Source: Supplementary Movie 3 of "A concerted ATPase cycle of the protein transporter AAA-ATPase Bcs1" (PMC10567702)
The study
Bcs1 is a seven-subunit AAA-ATPase of the inner mitochondrial membrane that moves a folded protein from the matrix to the intermembrane space. The authors use high-speed atomic force microscopy (HS-AFM) to follow its shape in membranes, in buffer at ambient temperature, under different nucleotide conditions.

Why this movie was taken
It is part of the basic description of the matrix-facing surface in single nucleotide conditions (no nucleotide, ADP, or ATPγS), before imaging with ATP. Here purified mouse Bcs1 (His-tagged, made in Pichia yeast), densely reconstituted in soy polar lipid membrane on mica, is imaged with 1 mM ADP. There is no fluorescent label: colour shows surface height, brighter meaning higher. Single panel; the scanned square is 60 nm wide (300 pixels) and its position shifts on the black canvas, as the movies were aligned after recording. The paper does not explain the uniform white areas. 1 frame per second, clock from 1 to 95 s. Scale bar 10 nm.

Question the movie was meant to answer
What does the matrix face of Bcs1 look like with ADP, and does its appearance change over time?

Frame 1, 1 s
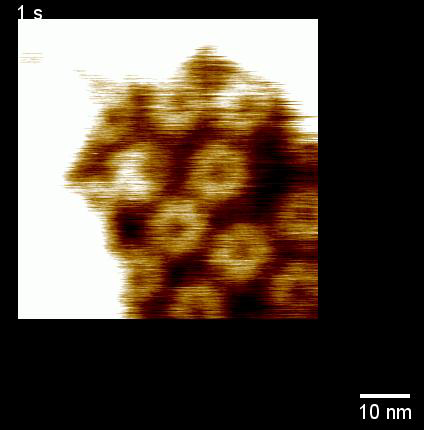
Bcs1 is a ring of seven subunits anchored in the inner mitochondrial membrane by transmembrane helices, with its AAA-ATPase domains facing the matrix. From other work, its main client is the Rieske iron-sulfur protein, which folds and acquires its cluster in the matrix. Bcs1 then passes the folded domain across the membrane for insertion into respiratory complex III. Known structures suggest an airlock: without nucleotide or with ADP, a wide cavity opens to the matrix, and ATP-like binding contracts it.

Here Bcs1 has only ADP, a hydrolysis product that cannot drive the cycle, and no client is listed, so the movie asks whether the post-hydrolysis state holds still or fluctuates by itself. At 1 s, several Bcs1 molecules present their matrix face as separate rings about 12 nm across, each with a lower centre, as expected for an open vestibule. The tip cannot fully enter a narrow cavity, so the dip probably understates its depth and width. The seven subunits are not resolved. The rings pack closely, about 14 nm between nearest centres, without an obvious regular lattice. One molecule near the saturated border stands higher on one side, perhaps because it is tilted or carries extra material; a single frame cannot tell.

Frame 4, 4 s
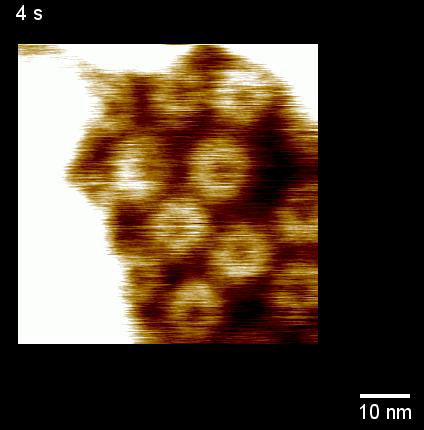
Bcs1 holds its ADP conformation over these three seconds. The fully imaged molecules keep their diameter, and no ring visibly contracts or closes. Their central dips vary in clarity from scan to scan, most obviously in the middle molecule, where streaks now cross the dip. This is no more than line-to-line flicker, so it is not evidence of a vestibule closing, although subsecond motion of the AAA domains could be hidden in it. The quiet is what I would expect if ADP leaves the ring without the ATP binding that would drive contraction.

The molecules also keep their neighbours and spacing, so the assembly shows no obvious rearrangement; dense packing, and possibly contact with the mica support, probably limits their diffusion. A further ring now seen whole at the lower edge was brought in by the shifted scan area.

The uneven molecule stays high on the same side in every scan, making a one-scan glitch unlikely. Now that side looks like a crescent around a lower centre, which fits a tilted ring, but attached material remains possible.

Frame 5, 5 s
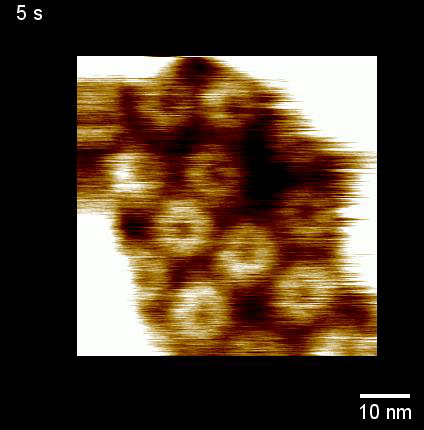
Bcs1 still shows no conformational switch with ADP. The middle molecule, whose dip was crossed by streaks a second ago, again shows a clear lower centre inside a ring of unchanged width, which supports reading that loss as scan flicker rather than a vestibule closing. Its upper-right neighbour now reads lower and fainter while the lowest full ring reads higher. A small vertical movement or tilt of individual rings is possible, but one scan cannot separate that from height levelling. Neither ring changes its footprint.

The scanned area has moved about 12 nm sideways, bringing a further ring fully into view. It has a similar diameter and a shallow centre, so the open-looking form is shared across the patch. Neighbours keep their spacing, and the uneven molecule stays high on the same side.

The saturated border has redrawn itself within one second while the proteins held their positions, so it is probably not a stable membrane structure.

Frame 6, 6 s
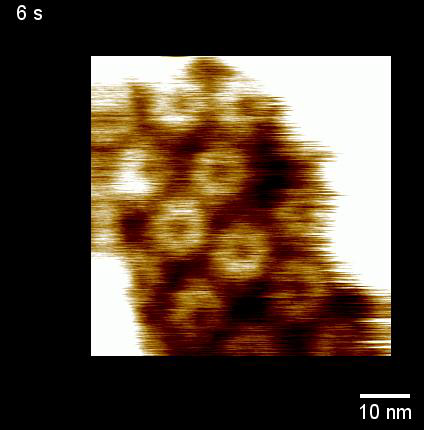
Bcs1 with ADP still shows no switch, and this second helps explain the height changes noted at 5 s. The upper-right neighbour of the middle molecule, faint a second ago, is again a full ring with a lower centre and much the same width. The lowest full ring and the ring near the right border have instead dimmed and lost part of their outlines. Molecules near the top of the scan mostly read higher and those near the bottom lower, so the change follows scan position. That favours height levelling over rings tilting or sinking individually, and the faded rings are not evidence of closure.

The upper rings also shift slightly one way and the lower ones the other, by up to about 3 nm. This graded offset suggests drift during the scan more than diffusion, and each molecule keeps its neighbours. The two central rings remain clearly open-centred, and the uneven molecule is still high on the same side, so its asymmetry is persistent.

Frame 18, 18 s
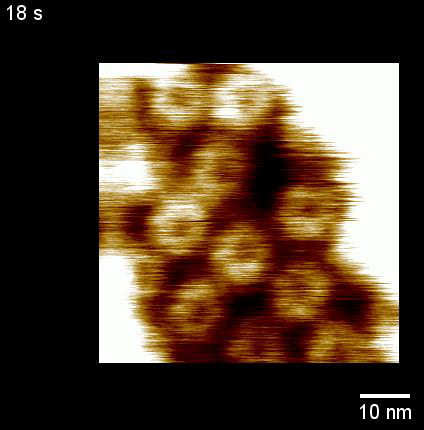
Bcs1 with ADP remains in its open-centred form through these 12 seconds, with no coordinated change across the patch. The middle molecule and its lower-right neighbour keep their ring width, lower centres and spacing of about 14 nm. The rings that had faded at 6 s, near the right and lower edges, regain their outlines and vary from scan to scan, which further supports height levelling over closure. The ring beside the right border now shows a whole rim and central dip.

The exception to watch is the middle molecule's upper-right neighbour. It was a round ring through about 10 s, then looked increasingly skewed, and now has a faint far side and no clear dip. Its neighbours stay round, so a local tilt or wobble is possible, but distortion along the scan lines could do the same. It does not resemble symmetric contraction of seven subunits.

The uneven molecule is still high but now merges with the saturated border, so its crescent shape cannot be judged here.

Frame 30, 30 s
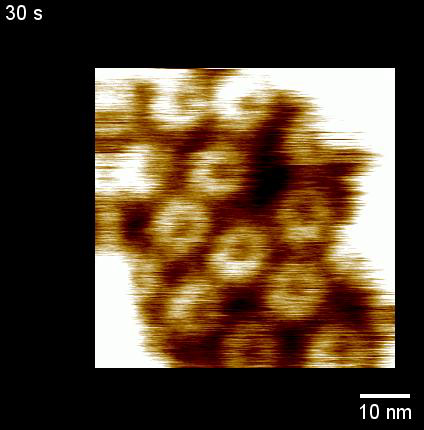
Bcs1 with ADP stays in its open-centred state through 30 s, but the heptamer flagged at 18 s has become lopsided. The middle molecule's upper-right neighbour shows a clear lower centre again at 30 s, yet its outline is a C: the side next to the deep gap still reads much lower than the opposite side. Both sides were nearly level up to 4 s, so the difference has built up over tens of seconds and this clearer scan only partly relieves it. The ring may tilt toward the gap, or some AAA domains on that side may sit lower; neither would be symmetric contraction of seven subunits. The middle molecule stays even over the same time, so a tip change that affects every ring alike is unlikely.

The lower-left ring is also skewed now, but it was nearly round at 19 s, so its shape still flickers. The two rings near the right border blur at 20 to 22 s, then recover their rims and central dips at the same sites, which argues against dissociation. Two further open-centred rings now show most of their rims at the lower edge. The middle molecule and its lower-right neighbour keep their width and spacing throughout, so ADP alone drives no visible opening-and-closing cycle, though motions faster than the one-second scans could be missed.

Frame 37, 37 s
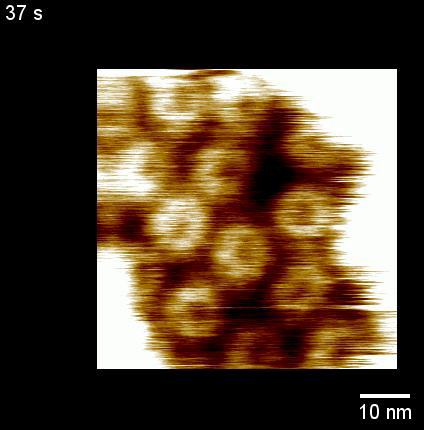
Bcs1 with ADP again shows no shared conformational change. The lower-left ring, skewed at 30 s, is close to round from 33 to 36 s and by 37 s still has a distinct lower centre, with its far side a little lower. Its skew reverses in place, so skewing by itself does not mark a damaged heptamer.

The middle molecule's upper-right neighbour does not recover in the same way: it keeps the crescent form it had gained by the late twenties, low on the side facing the deep gap. The left ring at the lower edge does the opposite, showing its clearest whole rim and dip so far at about 32 to 35 s. The ring between the middle molecule's lower-right neighbour and the lower edge looks flattened at 33 s, slanted at 35 to 36 s and faint now; a line jump just below it affects its height here. These changes are not synchronised between molecules, and none resembles symmetric contraction. Lasting tilt is a fair reading for the crescent, while the other changes could be scan noise.

The middle molecule and its lower-right neighbour keep their width and spacing, though the middle one's dip is shallower in this scan.

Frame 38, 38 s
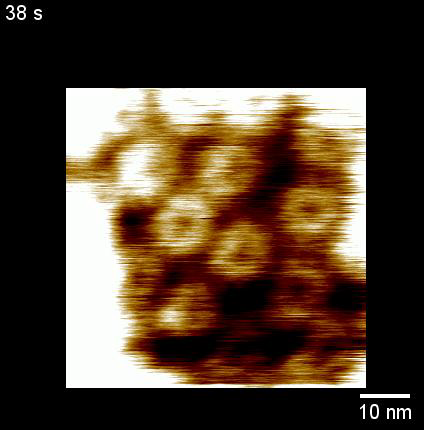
Bcs1 with ADP still shows no shared switch, and the middle molecule's shallow dip at 37 s was transient: its centre is clearly lower again within a ring of unchanged width. Its lower-right neighbour and the ring near the right border also stay open-centred. The faint ring below them is still low, but a small central dip and partial rim have returned, so it has not closed or left the membrane.

The lower-left molecule changes most. It has lost its distinct dip and stands high at one spot on its lower-left side, within roughly the same footprint, while the middle molecule's upper-right neighbour becomes an evenly high, slanted patch. A few AAA domains may be raised, or rings tilted. This is a poor scan for judging shape, however: the imaged area moved about 7 nm since 37 s and the whole lower part reads very low, hiding the lower-edge rings, so these single-scan forms are weak evidence for either.

The uneven molecule, now partly separated from the border, is again high on the same side, supporting a lasting asymmetry.

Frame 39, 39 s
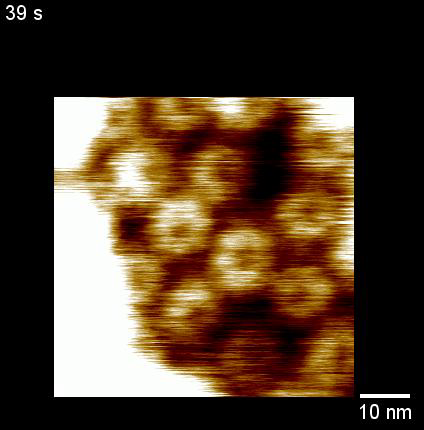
Bcs1 with ADP still shows no shared switch. The faint ring beside the lower edge, low at 38 s, again has a nearly whole rim around a shallow centre at the same spacing from its neighbour, so that heptamer had neither closed nor left the membrane. The middle molecule, its lower-right neighbour and the ring near the right border keep their footprints and lower centres, although the middle one's dip looks smaller in this scan.

The lower-left molecule's isolated peak did not last. Its high material now forms a slanted band toward its upper side, still without a clear dip. A few AAA domains or the whole ring may be rocking, but a one-second change of this kind fits scan noise equally well. The middle molecule's upper-right neighbour, an even patch in the disturbed scan at 38 s, is again a crescent with a low side toward the deep gap, so that asymmetry returns as soon as the scan settles.

The uneven molecule remains high on the same side. Parts of the molecules above it, already seen until 37 s, show again after being saturated at 38 s, so the saturated area can cover protein without removing it.

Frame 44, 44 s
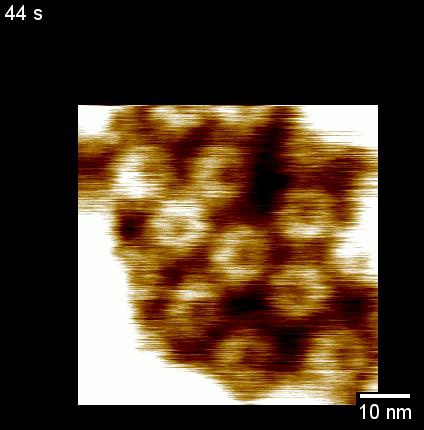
Bcs1 with ADP stays open-centred through 44 s in most molecules, and the lower-left molecule's loss of its dip is partly reversible. That heptamer shows a lower centre inside a faint rounder rim at 40 to 41 s, then returns to a slanted band. Its far side stays lower than at 35 to 36 s, so it has not fully regained its earlier even rim. This could be rocking between tilts, or scan noise on a ring that leans. The middle molecule's dip narrows and broadens within the same footprint, while its lower-right neighbour and the two rings to the right keep or regain their rims and centres. The middle molecule's upper-right neighbour is still a crescent.

The two rings at the lower edge show again, but no longer alike: the right one is well raised, while the left one is fainter and less complete than its clear ring of 32 to 35 s.

The uneven molecule remains high on the same side, with a lower opposite side.

A deep gap beside the middle molecule's upper-right neighbour, probably lipid or a membrane defect, also persists. At about 8 nm it is too narrow for another ring, yet no neighbour drifts into it, which suggests that Bcs1 is held in place by more than crowding, perhaps by the support.

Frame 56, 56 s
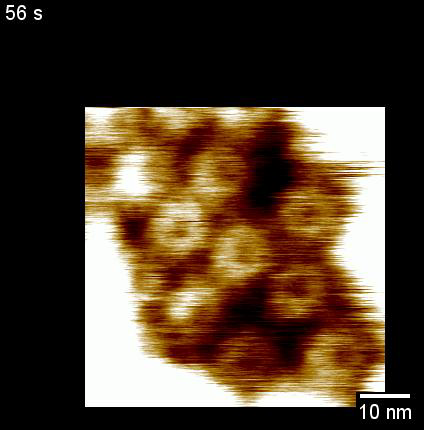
Bcs1 with ADP keeps its open-centred form in most molecules through 56 s, and one heptamer stands out as repeatedly changing shape. The lower-left molecule becomes a ring with a lower centre at 46 s and stays ring-like to about 50 s. It then slants again, and by 56 s it is a compact high patch on its lower-left side with a weak band rising from it, much like the peak at 38 s. Recurrence on the same side, while the ring to its right at nearly the same scan height stays round, makes pure noise less convincing than I judged earlier. That heptamer may be leaning and rocking, or a few AAA domains may be loosely held, though a tip effect remains possible. The middle molecule's upper-right neighbour keeps its crescent form, so two heptamers beside protein-free gaps are now lopsided.

The middle molecule, its lower-right neighbour and the two right-hand rings keep their positions and lower centres, so the behaviour is not shared. The left ring at the lower edge is now only a faint partial rim, still in place. Its right neighbour, on the same scan lines, has not faded with it, so line levelling is a poor explanation; that heptamer may be sinking or tilting into the membrane. The uneven molecule's high side varies in height but never switches sides, which fits a fixed asymmetry.

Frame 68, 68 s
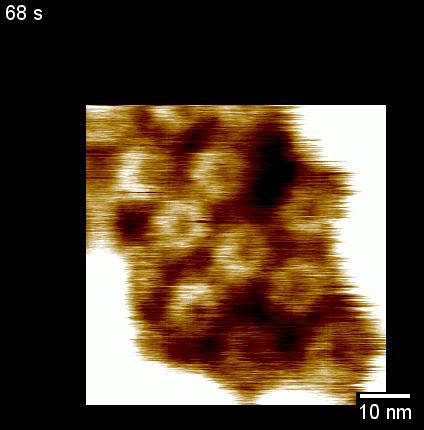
Bcs1 with ADP remains open-centred through 68 s in most molecules, but its lopsided heptamers stay lopsided. The middle molecule's upper-right neighbour is skewed or partial from 58 to 66 s and fuller at 68 s, with a visible centre, yet its gap-facing side still reads only about half as high as the other. The lower-left molecule stays a slanted band or patch until 66 s and is now an arc, high on its upper side around a hint of a dip. The lower of the two right-hand rings sharpens.

Both lopsided heptamers are low on a side facing a protein-free gap, while the middle molecule stays round. Missing lateral support from a neighbour could let such a ring tilt, though this is a guess, since other rings beside gaps stay even. Their scan-to-scan skew does not rise and fall together, so a shared scan effect has little support, although local tip effects at gap edges remain possible.

The left ring at the lower edge is still a faint partial rim at its old site.

The uneven molecule, a nearly solid peak at 56 s, is now a crescent around a lower centre, high on the same side. This supports a Bcs1 ring with a persistent tilt or attached material there. Molecules and the deep gap keep their places, consistent with restrained diffusion.

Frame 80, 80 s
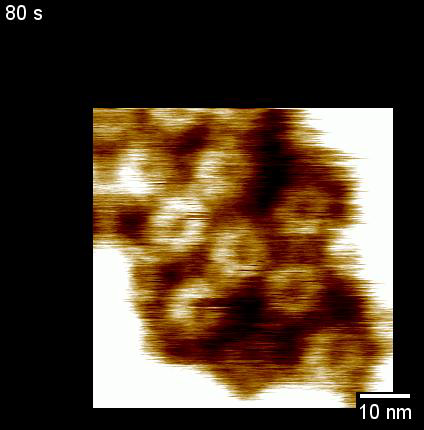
Bcs1 with ADP keeps its open-centred matrix face through 80 s, but one heptamer is lost from view. Only a small raised spot remains at the site of the left lower-edge ring around 73 to 74 s, and from 76 s the area is nearly as low as the neighbouring gap, with no recognisable rim. The loss ends a slow fade since the clear ring of 32 to 35 s. Its right neighbour, on much the same scan lines, stays visible and sharpens at 78 s, so levelling is unlikely. A stepwise sinking or tilting of that Bcs1, perhaps under the tip, fits the gradual decline better than a single sudden detachment, but whether the molecule has finally left cannot be told.

The clearest heptamer now is the lower of the two right-hand rings: it is a rounded rim with a lower centre in most scans from 69 s, stands highest at 78 to 79 s and is dimmer again at 80 s within a similar footprint. The middle molecule and its lower-right neighbour also keep their centres. Nothing indicates coordinated contraction.

The uneven molecule alternates between patch and crescent, always high on the same side. The lower-left molecule remains an arc, and the middle molecule's upper-right neighbour a crescent.

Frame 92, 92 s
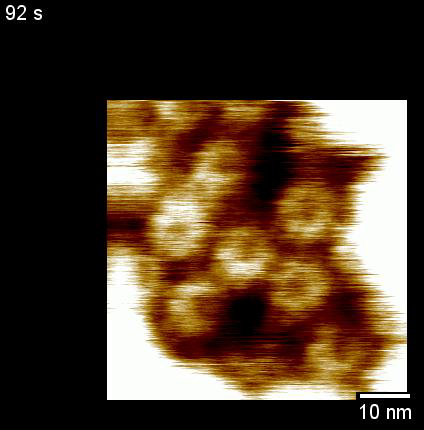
Bcs1 with ADP stays open-centred through 92 s, clearest in the two right-hand heptamers. The upper one, flattened and faint at 80 s, is rounder from 82 s and by 92 s has a whole rim of about 11 nm around a lower centre; the lower one also keeps its site and dip. This looks like better tracking of an unchanged ring, not a new state.

The two lopsided heptamers persist. The middle molecule's upper-right neighbour often narrows to a slanted band from 82 s, and the lower-left molecule is slanted in most scans and a partial arc at 92 s. Each stays low on the side facing a gap while the middle molecule and the right-hand rings stay round, so a lasting local tilt, or AAA domains lowered on one side, is now likelier than scan noise alone. Tip effects at the gap edges cannot be excluded.

No rim returns at the missing lower-edge ring's site, which reads about as low as the gap beside it, so real loss or sinking is much likelier than poor scans. Elsewhere neighbours hold their places. Without ATP, Bcs1 shows slow, local changes in a few molecules but no shared contraction.

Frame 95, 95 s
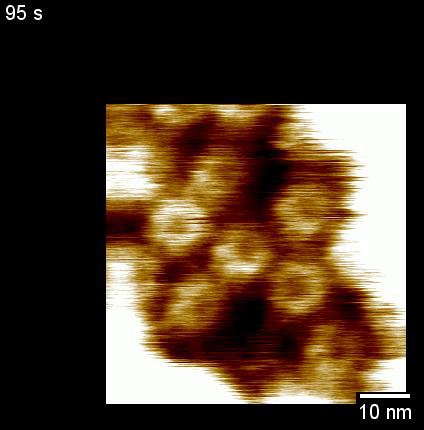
Bcs1 with ADP ends the movie with its matrix face open-centred and no shared contraction. The middle molecule, its lower-right neighbour and the two right-hand heptamers keep their footprints and lower centres. The upper right-hand ring flattens at 93 s and rounds again at 94 s.

Not every heptamer ends as it began. The middle molecule's upper-right neighbour, an even ring in the first seconds, is a partial crescent with a low side toward the deep gap. The lower-left molecule regains a faint, nearly whole rim and dip at 94 s, then is a slanted band again at 95 s, so its ring is still there beneath the skew. The left lower-edge ring is gone from view. All three border protein-free gaps, which may leave them less supported, or more exposed to the tip.

Over 95 s, ADP-bound Bcs1 thus looks like a stable resting state with an open vestibule in its well-supported molecules. That would suit a ring waiting for a client and for ATP to drive closure, but neither was tested here, and subsecond motions could be missed.

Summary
Bcs1 is a seven-subunit AAA-ATPase that, from other work, carries the folded Rieske protein from the matrix across the inner mitochondrial membrane. Its vestibule receives the client and contracts on ATP-like binding, from about 40 Å with ADP to about 20 Å with ATPγS in the yeast protein [PMC12219900]. Here ADP-bound heptamers show their matrix faces as rings roughly 11 to 12 nm across, with lower centres and nearest neighbours about 13 to 15 nm apart. From 1 to 95 s the middle molecule, its lower-right neighbour and the right-hand rings keep their sites and lower centres, and no shared contraction appears. Three molecules do change slowly. The middle molecule's upper-right neighbour is an even ring up to 4 s and a crescent, about half as high on its gap-facing side, from the twenties to the end. The lower-left molecule is nearly round at 33 to 36 s and mostly a slanted band or arc from 39 s. The left lower-edge ring is whole at 32 to 35 s, faint by 56 s and not recognisable from about 76 s, while its right neighbour on the same scan lines persists. These are local losses of height, not the whole-ring switch expected of the ATPase cycle.

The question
With ADP, the matrix face of Bcs1 looks like a ring with a lower centre, consistent with an open vestibule, and this form does not change over 95 s in most molecules. The movie answers this clearly at one-second, whole-ring resolution: compare the middle molecule and its lower-right neighbour at 1, 38, 68 and 95 s. The study's companion movies sharpen the answer. Without nucleotide Bcs1 shows similar rings, so the stable ring is not special to ADP; with ATPγS the faces are flat discs; and with ATP, whole molecules turn higher and lower again between one-second scans. A comparable slow switch would therefore have been seen here. The movie answers only partly whether individual molecules fluctuate: single-scan skews, as at 38 s when the scan area was moving, can be noise, whereas the slow changes persist. Subunits are not clearly resolved, the tip probably understates the cavity, and subsecond motion could be missed.

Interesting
First, one Bcs1 near the saturated border is always higher on the same side when visible, a crescent at 68 s. It could be a tilted ring or carry attached protein or lipid. The asymmetry is fairly certain, its cause is not. Rotating the scan direction and imaging before and after a high-salt wash would help.

Second, the middle molecule's upper-right neighbour and the lower-left molecule become lopsided and stay low on a side facing a gap, while the middle molecule stays even. Their scan-to-scan skew is not synchronised, which argues against one shared scan effect. They may tilt where a neighbour's support is missing, or have lowered AAA domains. The change is fairly certain, the cause is not, since other rings beside gaps stay even. Comparing trace with retrace, lower force and sparser or denser packing would test it.

Third, most molecules hold their places beside a persistent gap, while one lower-edge ring fades over about 40 s and is lost. Mica contact may restrain Bcs1. The slow fade suggests sinking or tilting, perhaps under the tip, before any departure. The loss is likely real, its route unknown. Membranes suspended off the support, and lower-force wider scans, would separate these.

